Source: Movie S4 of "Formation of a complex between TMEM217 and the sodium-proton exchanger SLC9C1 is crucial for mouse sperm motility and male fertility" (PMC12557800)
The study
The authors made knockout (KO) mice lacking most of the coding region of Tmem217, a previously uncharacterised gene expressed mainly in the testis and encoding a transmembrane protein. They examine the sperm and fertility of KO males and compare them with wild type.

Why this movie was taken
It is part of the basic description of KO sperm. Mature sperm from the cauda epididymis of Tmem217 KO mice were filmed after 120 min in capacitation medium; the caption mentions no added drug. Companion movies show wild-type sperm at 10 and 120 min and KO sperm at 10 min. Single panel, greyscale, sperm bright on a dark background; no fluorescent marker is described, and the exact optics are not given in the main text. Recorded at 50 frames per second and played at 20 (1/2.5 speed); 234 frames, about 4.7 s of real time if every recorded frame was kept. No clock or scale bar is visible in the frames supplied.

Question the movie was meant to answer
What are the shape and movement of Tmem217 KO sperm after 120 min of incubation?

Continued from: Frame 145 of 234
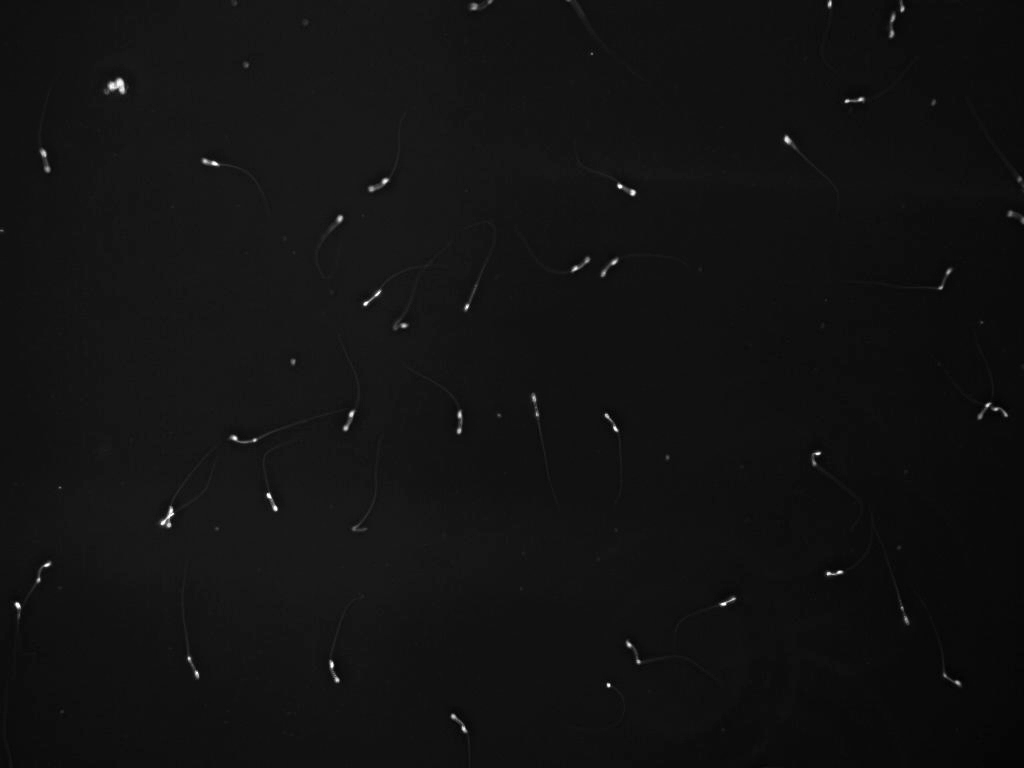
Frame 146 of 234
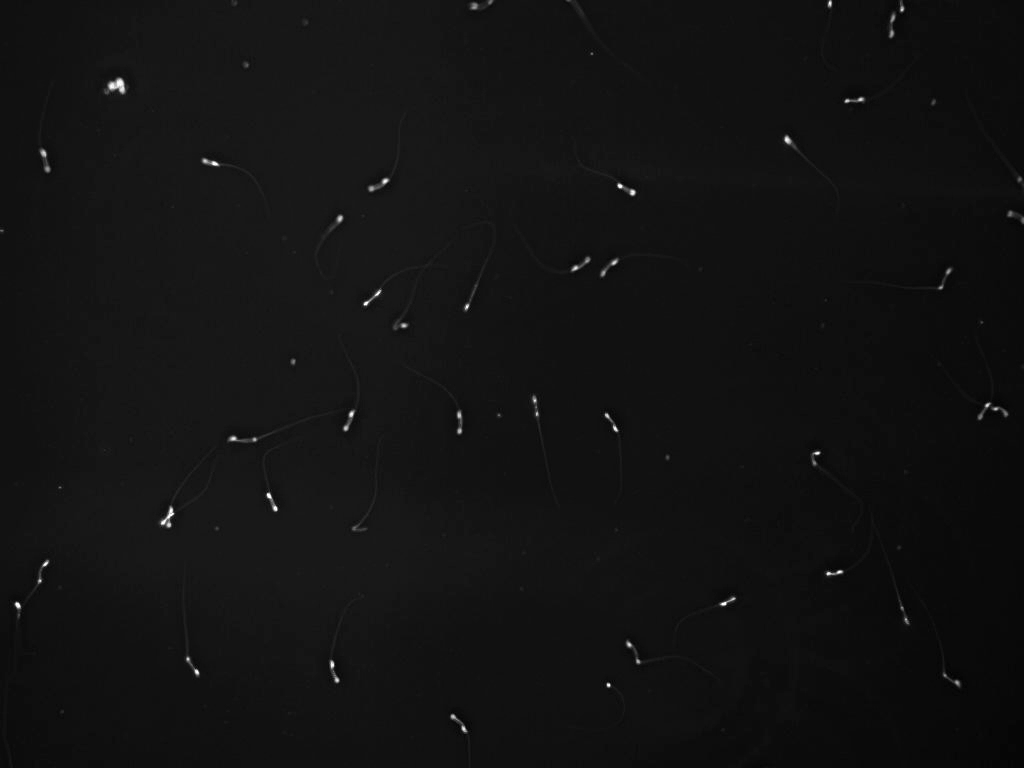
The left-centre knockout sperm is caught releasing one of its repeated midpiece hooks: within this 0.02 s most of the remaining curvature flattens, and its head is smeared by its own speed. The hook had also formed within a frame or two, so bending and release are about equally quick, as in a fast beat rather than a slow loading followed by a snap. Opposing dyneins could pull it straight, or the outer dense fibres could spring back when motors detach; one frame cannot decide. The junction and tail barely shift, so the release is mostly local to the midpiece.

The lower-left cell stops straightening: its kink deepens by roughly 10° as the proximal tail loses its shallow curve. Both parts changing together suggests real flexing and coupling across the junction, though a step this small is within the rocking this cell shows all the time. The left-edge cell's front also swings slightly. Other sperm, including the sharply kinked ones, keep their shapes, and none visibly advances in so short a time.

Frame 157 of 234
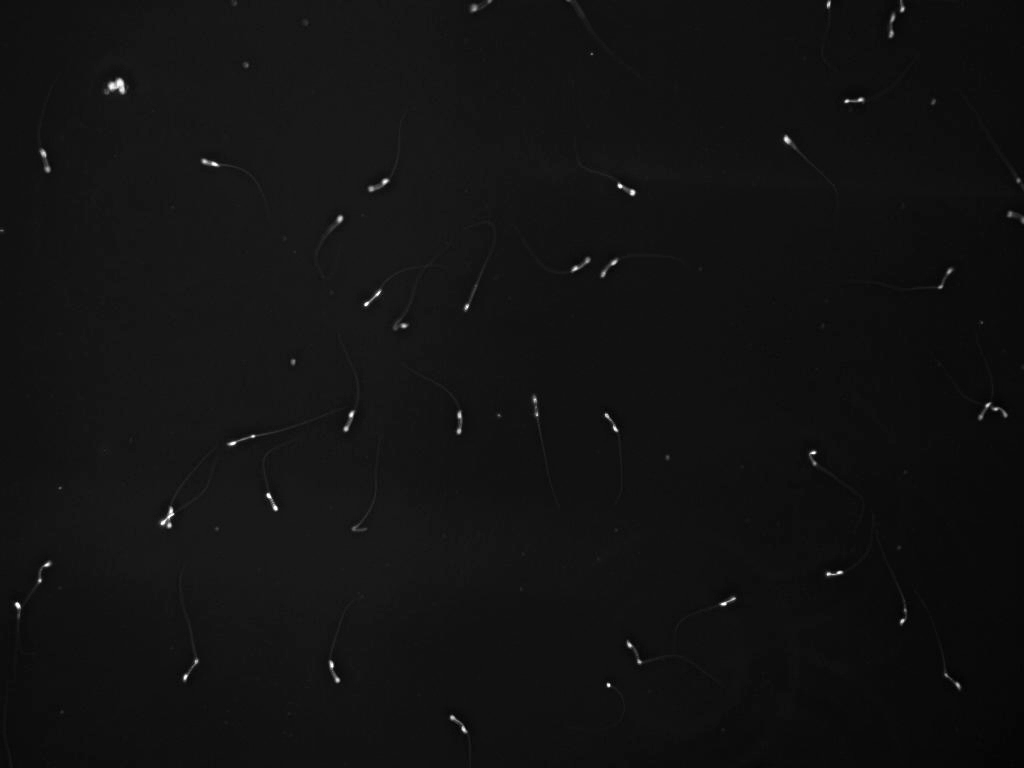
The lower-left knockout sperm finally switches bend direction again, ending a bend it has held for about a second. It keeps its angle for about 0.1 s, is nearly straight by 0.14 s, and bends about 45° to the opposite side by the end, returning to the side it favoured earlier. The junction shifts against the head's swing and the tail curves, so force reaches the tail. Its swings take only 0.1-0.15 s, against about 1 s between reversals, and it kept rocking while it waited, so the dynein can still slide quickly; delayed switching or mechanical catching at the junction better explains the slow rhythm than weak motors alone.

The left-centre cell straightens, briefly hooks its midpiece again by 0.1 s, straightens by 0.14-0.16 s, then stays straight to the end, a short rest after its run of hooks. The lower-right cell curls its front again near the end. None clearly advances, and most others hold still.

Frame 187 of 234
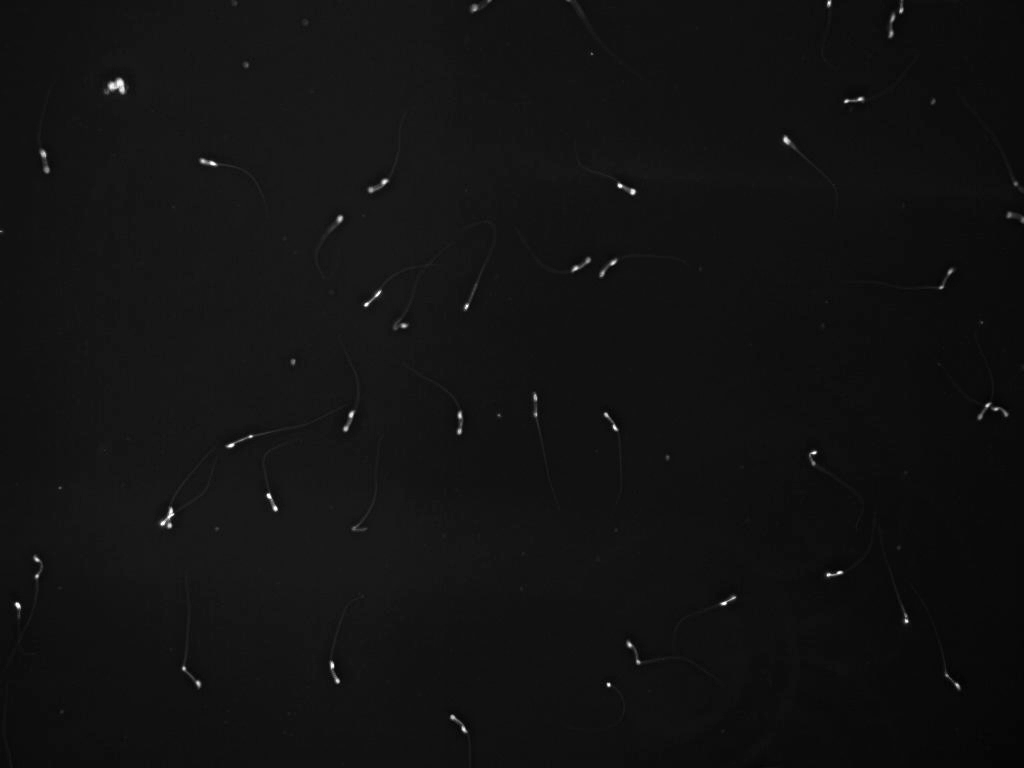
The active knockout sperm keep alternating bends, so dynein switching persists. The lower-left cell holds its bend for about 0.4 s, is nearly straight by 0.5 s and is clearly bent the other way by 0.6 s. As before, its tail curves during the fast swing and its junction shifts against the head. The gap between reversals is now about 0.6 s rather than 1 s, which argues against a fixed timer in this cell and fits switching, or escape from a mechanical catch, that varies from beat to beat.

The left-centre cell is back on its first side and hooks at least five times, with brief straight pauses between. Its favoured side has changed about every 0.8 s, with the fast flexing on top; opposing dyneins could be taking turns slowly, or a one-sided beater could be rolling. The left-edge cell's midpiece curvature reverses by 0.4 s and then stays on the new side, rocking, while the tail changes line. The lower-right cell reverses its front bend repeatedly but its head gains almost no ground, so its earlier progress was not sustained. The central sperm's shallow kink has passed through straight and now bends the other way. Most kinked neighbours stay still.

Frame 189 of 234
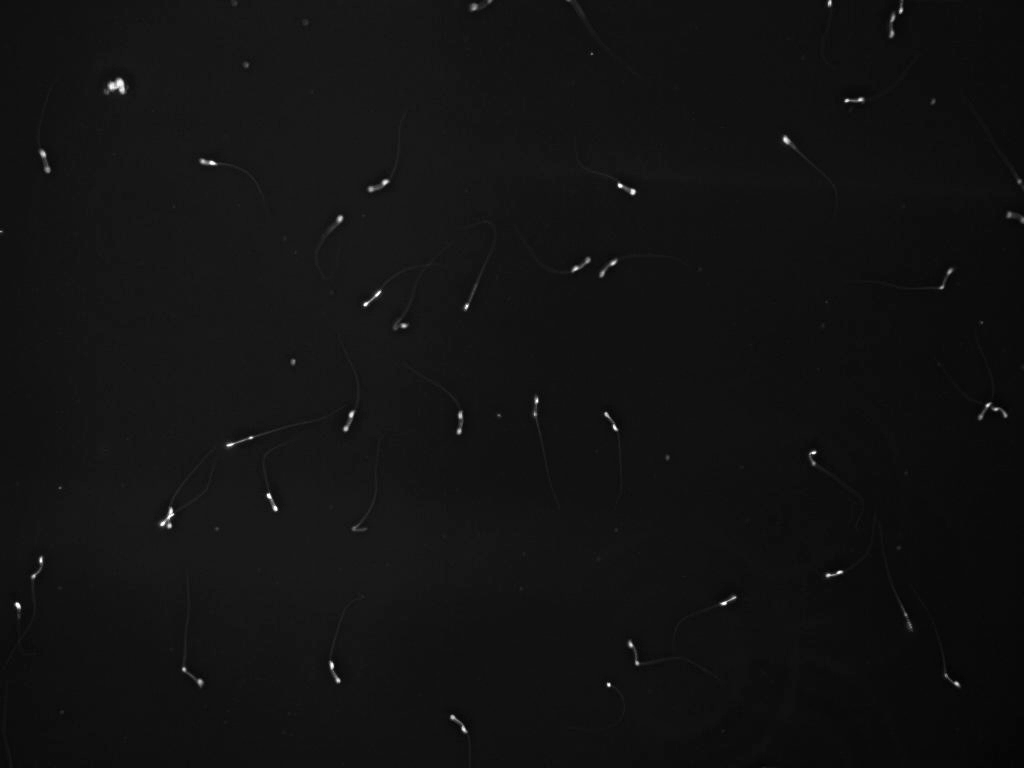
The left-edge knockout sperm unwinds its deep midpiece hook, a quick stroke within an otherwise irregular beat. Over 0.04 s its head swings outward by about 25° while the junction and proximal tail shift the opposite way, so the midpiece arc opens but stays curved. The tail's response shows that force crosses the junction. Active sliding by opposing dyneins or elastic recoil of the outer dense fibres could drive this release.

The lower-left cell holds its newly reversed bend near 55°, changing only by the 5-10° that it rocks anyway, so its half-beat is essentially complete. Near the lower right, one cell's head reaches farther outward as its compact front lengthens, probably by uncurling or tilting rather than by swimming, and a neighbour's front rocks by roughly 10°. The left-centre cell finishes releasing a small hook and is straight. Most others keep their shapes, so activity remains confined to a few cells.

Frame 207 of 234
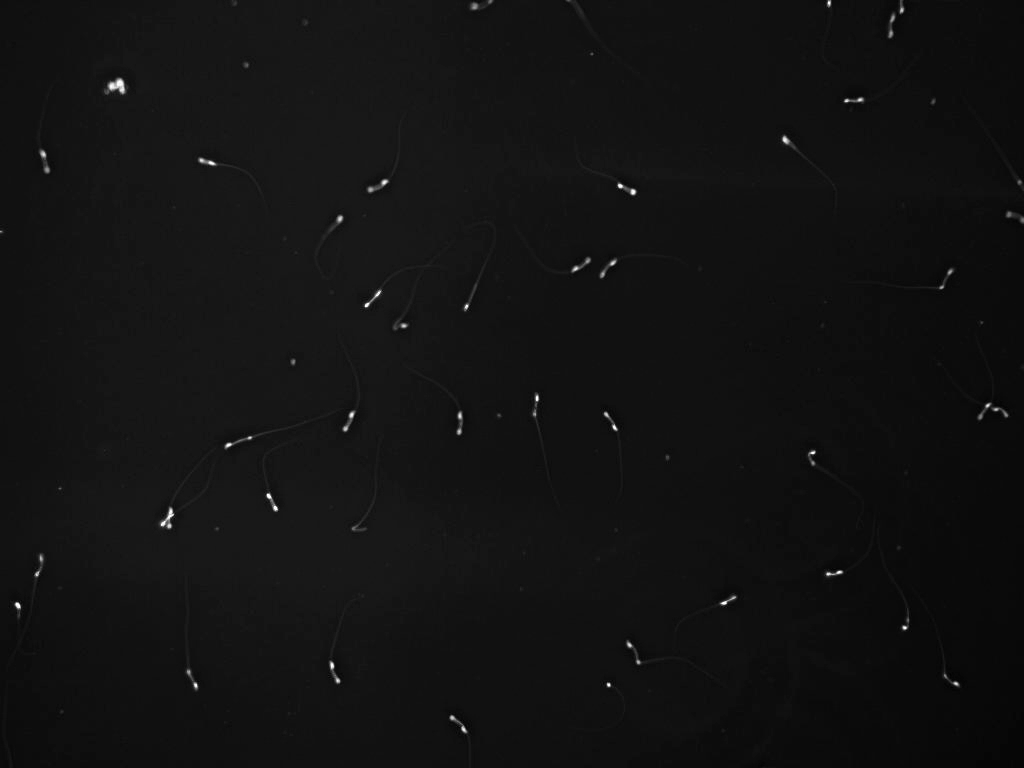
The lower-left knockout sperm begins another fast swing but stops partway. Its bend holds for 0.06 s, then loses 20-25° within the next 0.06 s as the junction moves against the head. It then stays roughly 25-30° from straight for about 0.24 s, still rocking by several degrees. This bend was released much sooner than the earlier ones, and the new pause falls at a shallower angle. A single mechanical catch at one deep bend therefore explains the slow rhythm less well; since the small beat continues, the motors have not simply stopped, and incomplete switching between opposing dyneins is more likely.

The left-centre cell moves to the opposite side again and makes three shallow midpiece hooks about 0.06 s apart, straightening by the end. The lower-right cell's front swings outward, curls back deeply and stays curled for nearly 0.2 s with an opposite curve in its tail, then reverses twice more; the cell gains only a fraction of its front length, so its beat yields little net thrust. The left-edge cell's tail straightens. Most others, including the sharply kinked sperm, barely move.

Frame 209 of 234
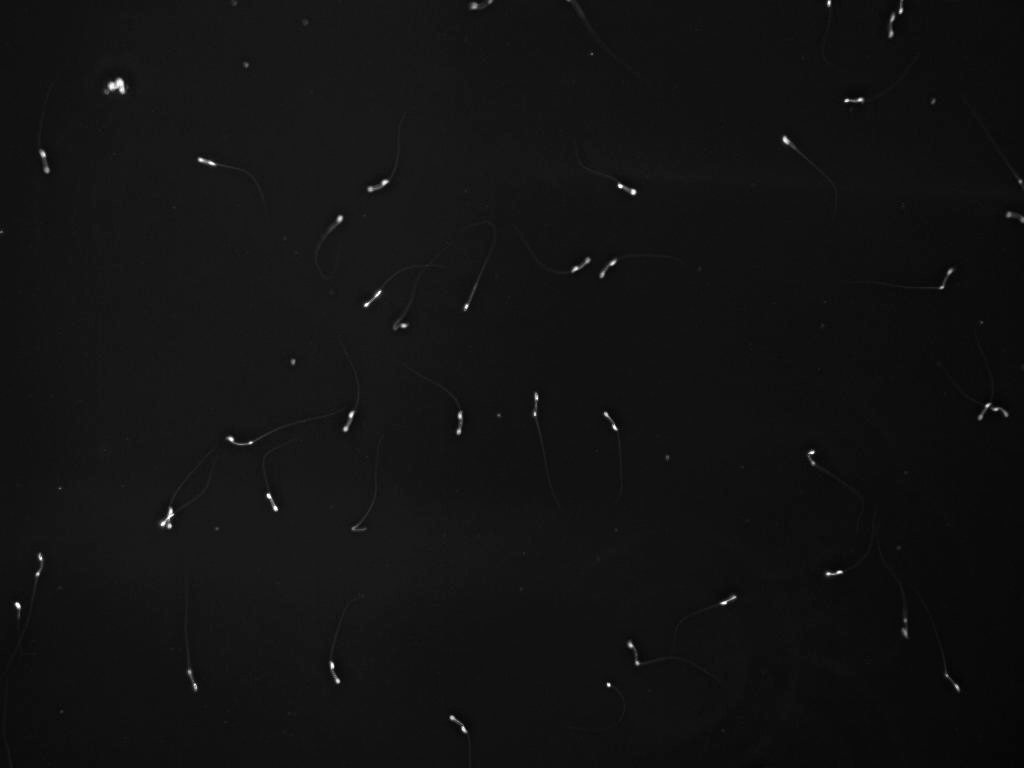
The left-centre knockout sperm drives its midpiece into a new hook almost as soon as it has released the last one, going from nearly straight to clearly curved within 0.04 s. This cell passes through a straight shape between bends, so recoil cannot easily explain bending away from it; dynein is probably sliding the midpiece doublets actively. As the head swings one way, the junction shifts the other and the proximal tail curves in the opposite sense, again showing mechanical coupling but not proving an active travelling wave.

The lower-right cell stays hooked for 0.02 s, then straightens its front within the next 0.02 s, pushing its head outward without establishing progress. Its neighbour's bend opens by about 15°, a twitch no larger than its usual rocking. The lower-left cell remains near its shallow angle, and most others hold still.

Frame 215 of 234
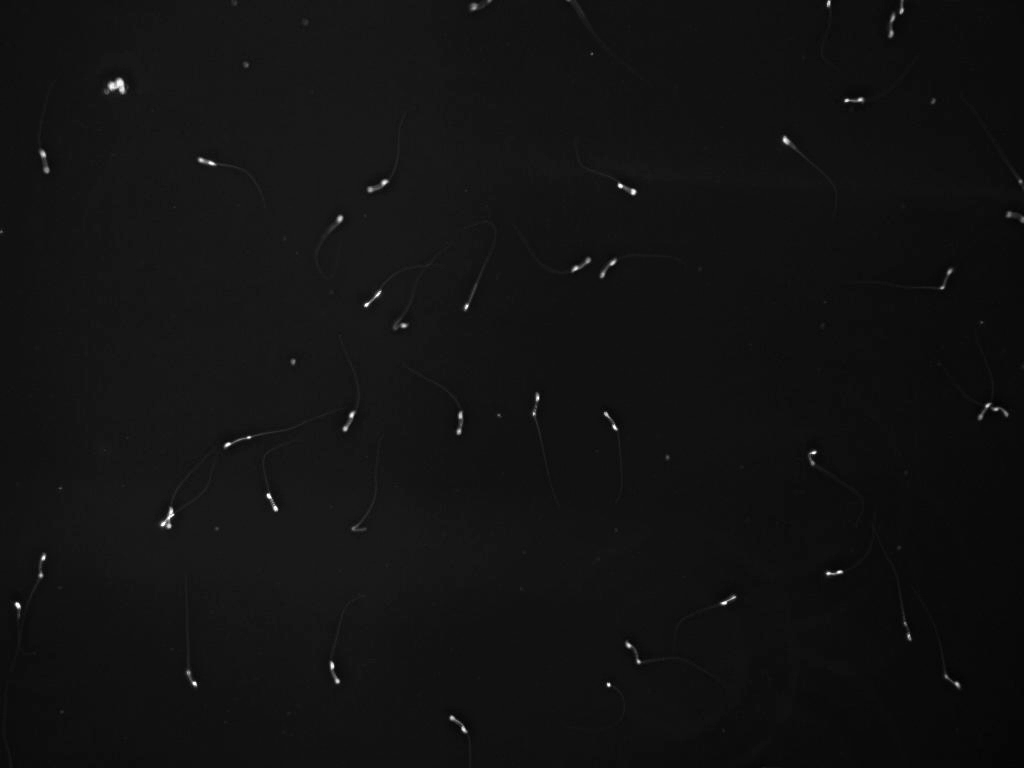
The left-centre knockout sperm lets its new midpiece hook go and ends slightly curved to the other side. The hook wavers over the first 0.06 s, is lost mostly within the next 0.04 s, and the flagellum stops with a slight opposite curve. The junction moves against the head as it opens, so coupling holds on release too. Overshooting straight leans toward opposing dyneins pulling, rather than recoil of the outer dense fibres alone.

The lower-left cell does not complete its unfinished swing. Its front drifts closer to straight, then falls back by roughly 10°, little more than its continual rocking.

In the left-edge cell the midpiece uncurls while the bend at the junction becomes clearer and the tail leans over, possibly bending passing tipward. The lower-right cell's front reverses again and then lengthens outward, with the junction a little farther forward, and its neighbour keeps rocking by about 10°. Most others stay still.

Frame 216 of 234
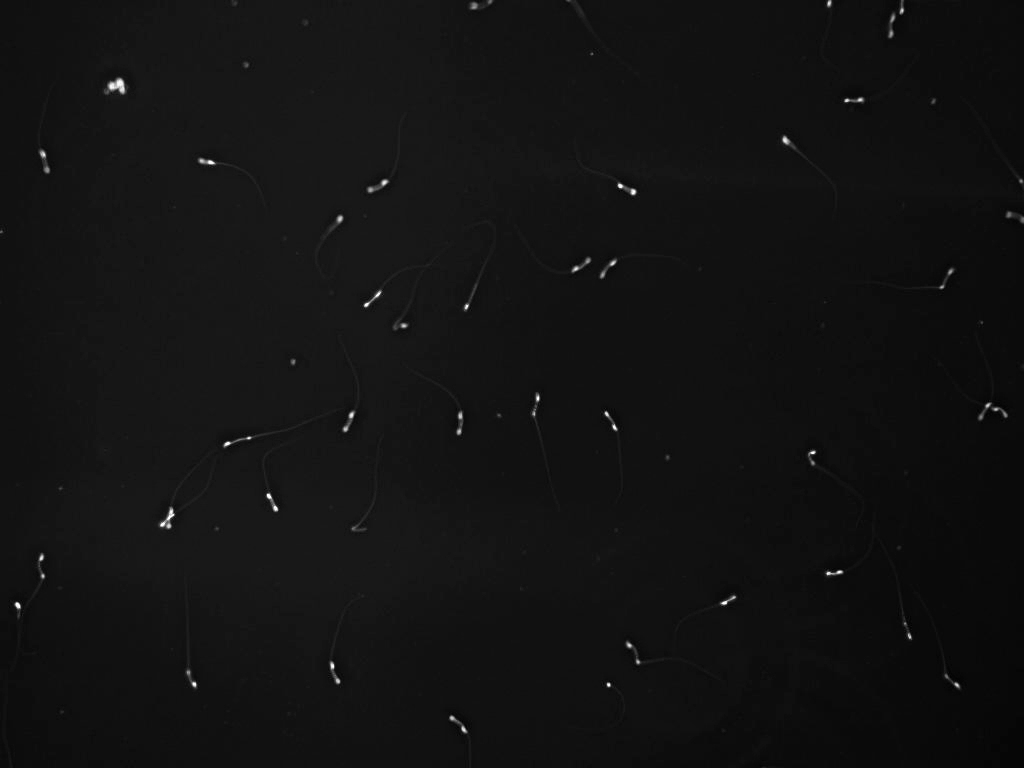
Most of these knockout sperm do not measurably change over this 0.02 s, but the left-edge cell keeps bending at its midpiece-tail junction. Its front segment turns by roughly 10°, the junction moves slightly sideways against the head, and the bend between midpiece and tail deepens. This continues the change seen just before, when the midpiece uncurled and the junction bend became clearer. It fits a bend moving from the midpiece toward the tail, driven by dynein, although an elastic response of the tail to sliding in the midpiece would look similar.

The left-centre cell keeps its slight curve on the side opposite to the hook it has just lost. That small overshoot suggests that opposing dyneins, not recoil alone, carried it past straight. The lower-left and lower-right cells hold their bends, and the sharply kinked neighbours stay still. No cell visibly advances, which is uninformative over one frame.

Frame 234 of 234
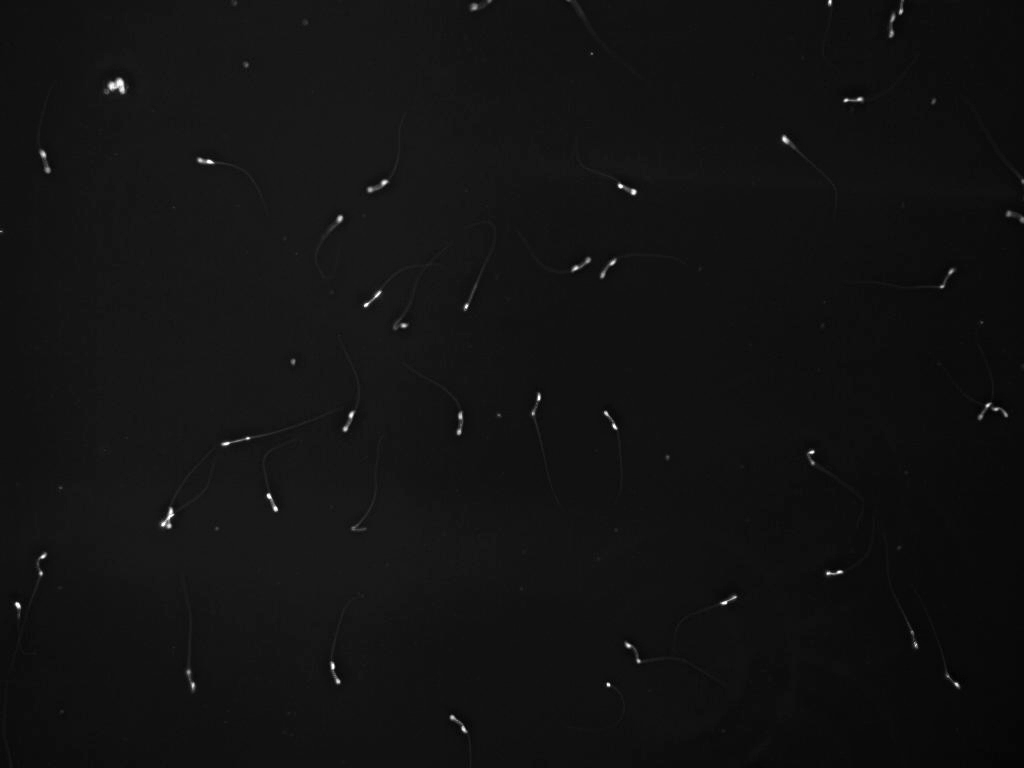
The left-centre knockout sperm beats briefly at about 8 Hz, then stops. From a slight curve to one side, its midpiece hooks to the other within 0.06 s, returns by 0.12 s, bends more weakly again by 0.18 s and is straight from 0.2 s. Curving to both sides means opposing dyneins probably alternate, with little reach into the tail.

The lower-right cell swings its front sharply outward by 0.24 s while its proximal tail curves, then realigns by the end. Head and junction finish forward by more than half a head-plus-midpiece length, so this stroke probably gave some thrust. The left-edge midpiece re-curls as its tail straightens. The lower-left kink opens almost to straight, then partly closes again at the end. The central sperm's shallow kink now clearly points to the side opposite to where it began.

Most others, including the sharply kinked sperm, hold still to the end. Without TMEM217, some axonemes can still beat quickly, but sustained, propulsive beating is rare here. This movie alone cannot separate poor activation, low ATP, a mechanical defect, death or sticking.

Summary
Mouse sperm swim when dyneins slide axonemal doublets on alternating sides, sending bends tipward. Capacitation normally boosts this through bicarbonate, calcium, cAMP and PKA. Over 4.7 s, these Tmem217 knockout sperm make this motion weakly and unevenly. Many are angled at the end of a bright front segment, probably head plus midpiece, and most flex little. The left-centre cell flexes its midpiece for much of the movie, often at 8-9 Hz and sometimes too fast to time at 50 frames per second, while the favoured side changes about every 0.8 s. The lower-left cell held one bend for about a second before reversing near 3 s; each swing took only 0.1-0.15 s, and small rocking continued during the holds.

Seen end to end, several sperm advance, which short intervals mostly hid. The lower-right cell goes farthest, by three to four front-segment lengths, mostly in two spells (frames 50-100 and after 200). The lower-left and left-centre cells gain about one length and the left-edge cell over half. Some apparently quiet cells also creep forward, while two hairpin cells stay put. Dynein sliding and some thrust therefore persist, but most swimming is very slow.

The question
The movie answers this. Heads and long tails are present, but many flagella are kinked, from shallow angles to hairpins (frame 1), and many kinks persist (frames 1-234). The kink lies near the expected midpiece-principal piece junction, though no marker places it at the annulus. Movement is weak, irregular and variable, with slow progress in a minority (lower-right cell, frames 56, 145 and 234) and no convincing hyperactivation. Companion movies give the contrast: about 95% of bright sperm points shift clearly within 1 s in wild type at 10 and 120 min, against 2% in knockouts at 10 min and 4% here, so two hours of incubation brings no evident recovery. With dbcAMP and IBMX at 120 min, about 80% of knockout points shift and the sperm swim. Death, permanent sticking or a missing motor therefore cannot explain most of the defect; too little cAMP signalling is the likeliest cause. Sperm lacking soluble adenylyl cyclase likewise barely twitch, and regain motility with a cAMP analogue and IBMX (PMC11855772). The movies do not measure cAMP or show what TMEM217 does to it.

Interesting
1. Several barely flexing sperm creep head-first, including one upper-left cell (frames 1-234). Their directions differ, and nearby particles and the hairpin cells stay put, so weak propulsion is likelier than drift; I am moderately confident. Longer, faster recordings could test this, with dynein-inhibited sperm as a control.

2. A central sperm's shallow kink passes through nearly straight (frame 145) and ends on the opposite side (frames 207, 234). The change is clear, but its cause is not: very slow bending, or a fixed kink turning as the cell rolls. Rolling might also explain the left-centre cell's regular change of side. Three-dimensional imaging would distinguish these.

3. Fast swings separated by long holds in the lower-left cell, with rocking throughout, suggest that switching between opposing dyneins or bend release fails more than sliding itself. My confidence is low, from one cell. Faster recording and curvature tracking as cAMP rises, plus demembranated sperm reactivated with ATP, would separate signalling from mechanics. Whether the kinks are fixed is also open: in Tmem225 knockouts, V-shaped and hairpin flagella build up as sperm pass through the epididymis (PMC10875271), so comparing caput with cauda sperm would show when they form here.

